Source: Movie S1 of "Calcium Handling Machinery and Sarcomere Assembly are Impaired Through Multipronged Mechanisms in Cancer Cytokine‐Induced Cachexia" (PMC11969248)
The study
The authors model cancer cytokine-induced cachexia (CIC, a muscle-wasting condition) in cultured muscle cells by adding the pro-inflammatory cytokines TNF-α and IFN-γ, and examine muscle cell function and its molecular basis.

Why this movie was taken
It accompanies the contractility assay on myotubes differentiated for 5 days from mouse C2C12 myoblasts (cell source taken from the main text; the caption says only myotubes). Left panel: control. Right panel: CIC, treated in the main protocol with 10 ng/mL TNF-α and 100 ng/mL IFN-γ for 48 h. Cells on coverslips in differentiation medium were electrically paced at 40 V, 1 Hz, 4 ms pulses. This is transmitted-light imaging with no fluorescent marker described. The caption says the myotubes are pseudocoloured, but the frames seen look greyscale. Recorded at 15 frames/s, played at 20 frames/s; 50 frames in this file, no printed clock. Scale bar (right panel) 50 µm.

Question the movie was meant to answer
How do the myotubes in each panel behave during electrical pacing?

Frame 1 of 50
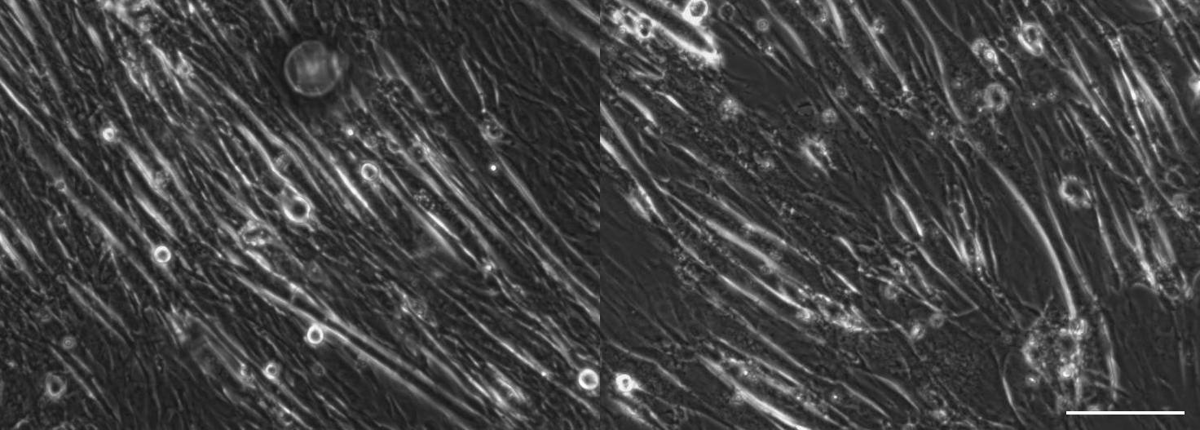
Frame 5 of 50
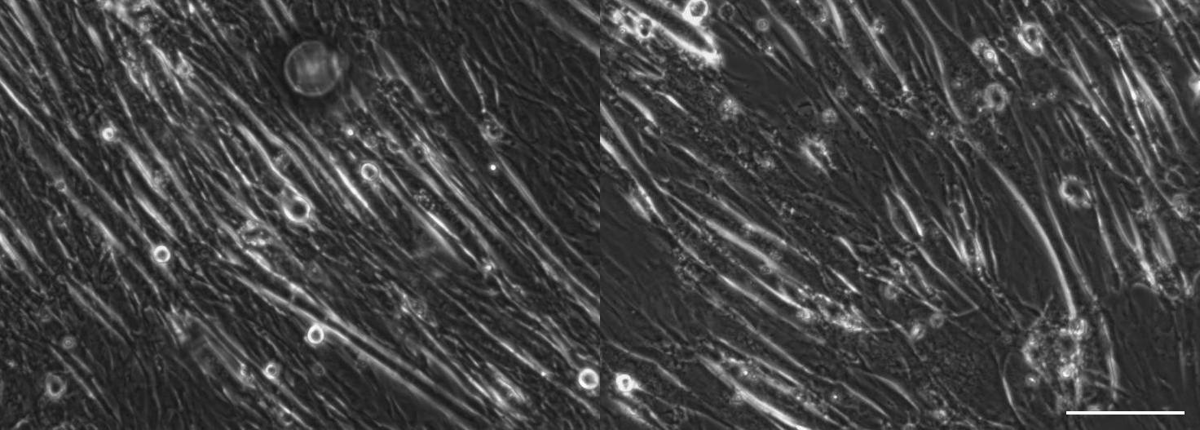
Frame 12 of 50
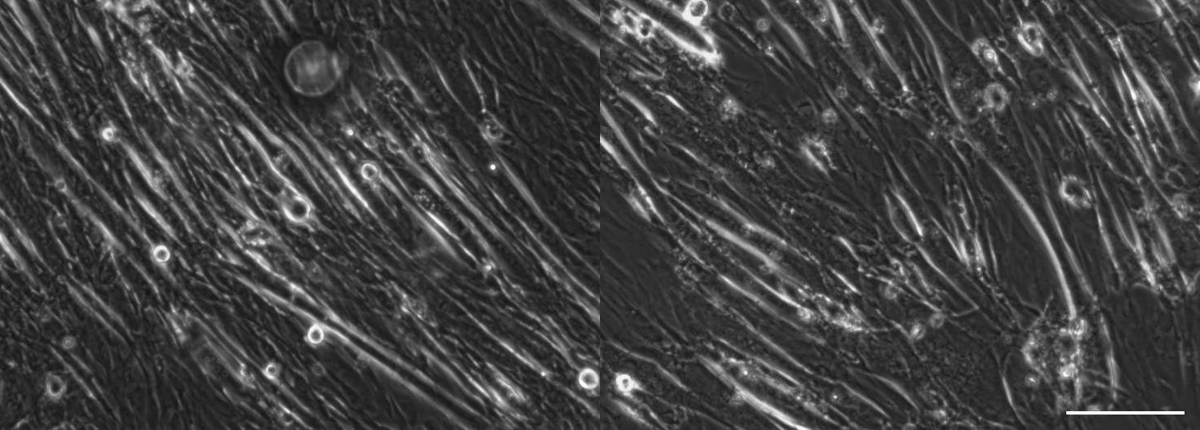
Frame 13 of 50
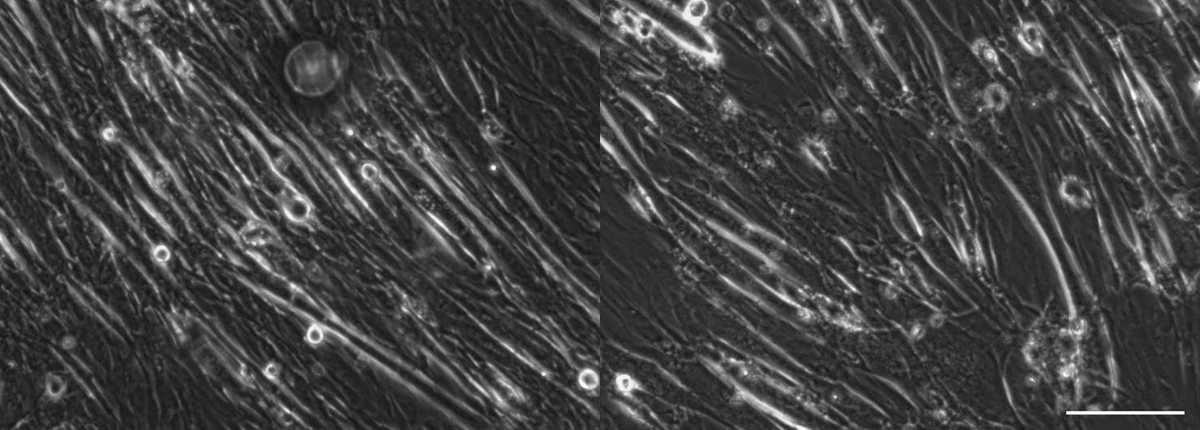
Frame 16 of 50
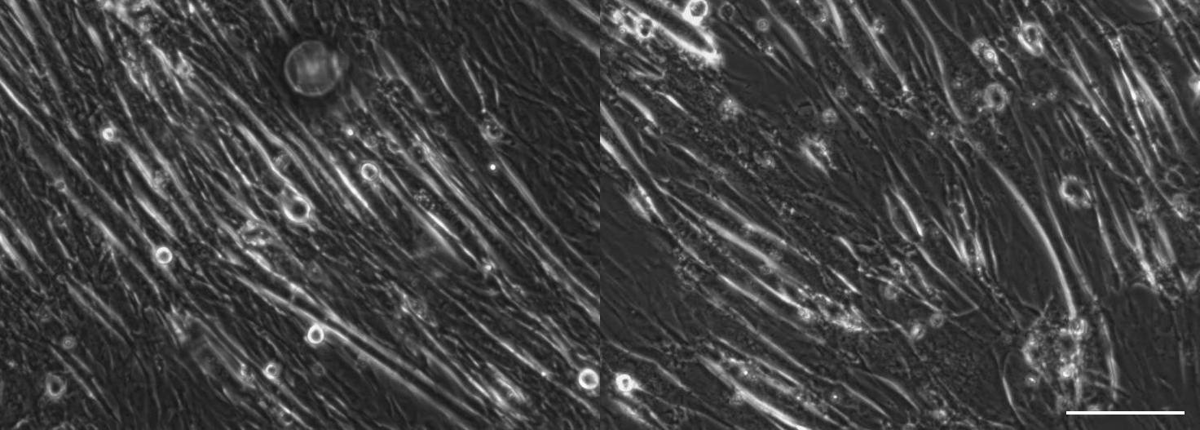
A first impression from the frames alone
CIC myotubes with open space around them do not shorten, so mechanical restraint is a weak explanation for their stillness. Seen: the elongated CIC fibres keep length and position to within about 0.1 µm for 50 frames, whatever phase is considered, while densely packed control fibres shift 0.3–0.6 µm in each twitch. Inference: fibres beside bare areas have fewer neighbours holding them, and fibres with damaged ends should shorten more if they generate force. Total stillness therefore points more to failed excitation, calcium release or sarcomere force than to failed force transmission or isometric restraint. Adhesion along the whole fibre could still hide force.

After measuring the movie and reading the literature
A "still" cachectic muscle cell twitches very faintly
Muscle cells treated with inflammatory proteins look motionless during electrical pacing, but fine tracking shows that the long curved one named by the first reader, and probably one or two others, move by about 0.03 µm in rhythm, so they are very weak rather than totally still.

The first reader saw cytokine-treated (CIC) myotubes beside bare areas staying still during pacing, and argued that stillness without neighbours points to failed excitation, calcium release or force rather than restraint.

The key premise fails first. The named curved myotube is not still. Tracked across its width, it steps three times, by 0.044-0.054 px with a null spread of 0.006 px, at frames 14, 27 and 39, then drifts back. That is about 0.02 µm averaged over its middle and up to 0.038 µm at the best segment. The interval matches the 12-13 frames of control twitches; the phase is one frame later. A second fibre does the same. In all, 2 of 42 CIC segments are strong and a third is marginal; none of 42 pass at six other periods. Only 6 of 703 CIC tiles pass, against 424 of 812 control tiles. Patches beside the curved tube stay still.

At the reader's own limit of 0.1 µm, CIC is indeed motionless: no segment of 42 exceeds 0.043 µm with a clear fit, against 32 of 50 in control. My own first pass also missed the motion, by averaging the panel and testing control's exact phase.

The curved tube's middle moves toward its chord and the ends do not detectably move. This suggests a weak pull along a tube held at both ends. It is inference: an active cell outside the view could drag the tube, and a compression echo of the control panel, though unlikely given the localisation, needs the original recordings to exclude. If genuine, pacing reached this field and excitation did not fail completely in that tube.

Why contraction is so weak is untested in the movie. The paper's data favour reduced calcium release with damaged sarcomeres: two thirds of CIC tubes keep a smaller transient, striation is lost, and RyR1, SERCA1 and myosin are lower. For the other 39 segments, no force, isometric force and small missed twitches cannot be told apart; a 0.1 px twitch is recovered in only 22 of 42. Whether open space frees a fibre is also unresolved, as two control measures disagree.

The paper scores full-dose CIC as zero contraction and expects that blunted transients could cause some; lower doses retain contraction. What remains new is modest: a faint paced movement, in one field, below what eye scoring detects. Deciding tests are the uncompressed videos, sub-pixel analysis of more CIC fields, an unpaced CIC recording, and a soft-gel force assay.

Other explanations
1) Passive drag: the tube is pulled by an active cell outside the field or out of focus. About 18%. For: amplitude is tiny. Against: motion peaks mid-tube and fades at both ends; flanking patches stay still. It would still mean some CIC cell contracts.
2) Compression or rate-control echo of the control twitch, one frame later. About 7%. For: shared file, shared interval, one-frame lag. Against: confined to two fibres (6 of 703 tiles), high-frequency noise constant by frame, returns gradually instead of one-way refresh, no periodic hits at other periods. Original separate recordings would settle it.
3) Chance. About 2%: periods and phases were searched after the fact, but 0 of 42 pass at six off periods and each of three steps is 7-9 null SDs in the curved tube (null samples correlated).
4) Stage or fluid motion from the pulse: about 3%; neighbours should move too.
5) For the 39 of 42 undetected segments: no force, isometric force, no excitation and below-detection motion cannot be separated here. A rigid 0.1 px twitch would be missed in about half (20 of 42).
6) CIC field not paced: about 5%, lowered by the synchronous-interval steps.

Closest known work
PMC11969248 (source, opened): nearest; same cells and weak-calcium/sarcomere cause, but scores full-dose CIC as zero contraction. What is left: a ~0.03 µm paced motion in 2 (perhaps 3) of 42 segments in its own movie.
PMC13558696 (opened by keyword): same group and assay; L3mbtl2 knockdown tubes partly retain weak, irregular contraction; knockdown, not a sub-pixel reading of cytokine-treated tubes.
PMC9378739 (opened by keyword): wrinkling silicone shows force falls, not vanishes, after cancer-cell medium or dexamethasone; the right test, different insult.
PMC3877628 (opened by keyword): TNF-α plus interferon lowers MyHC IIa; no contraction assay in passages returned.
PMC6555731 and PMC3534077, opened by keyword: substrate attachment; ~80% of paced normal C2C12 tubes contract.

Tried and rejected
My first report said no CIC twitch; that was wrong. Panel-wide spectra and jumps at control's exact frames and fits at shifted phases that skipped +1 frame hid it; clues were the excess at one curved segment and z 6.1. One CIC hit in the jump count (1 of 42) was noise: ill-conditioned trace, z 2.1. Control jump counts (30 of 50) are not used, since 10 of 50 also exceeded 0.1 px in null frames; the template fit is used instead. 'Sparse control regions move less' is not kept as evidence: rho 0.31 by tiles, -0.03 by segments. Bare-area count in CIC (0 of 14 vs 1 of 28) rejected: measure barely detects bare areas. Frozen CIC frames rejected. Bright CIC spots are drifting particles or debris. A check kymograph and a check 'curved mid' window missed the curved fibre.

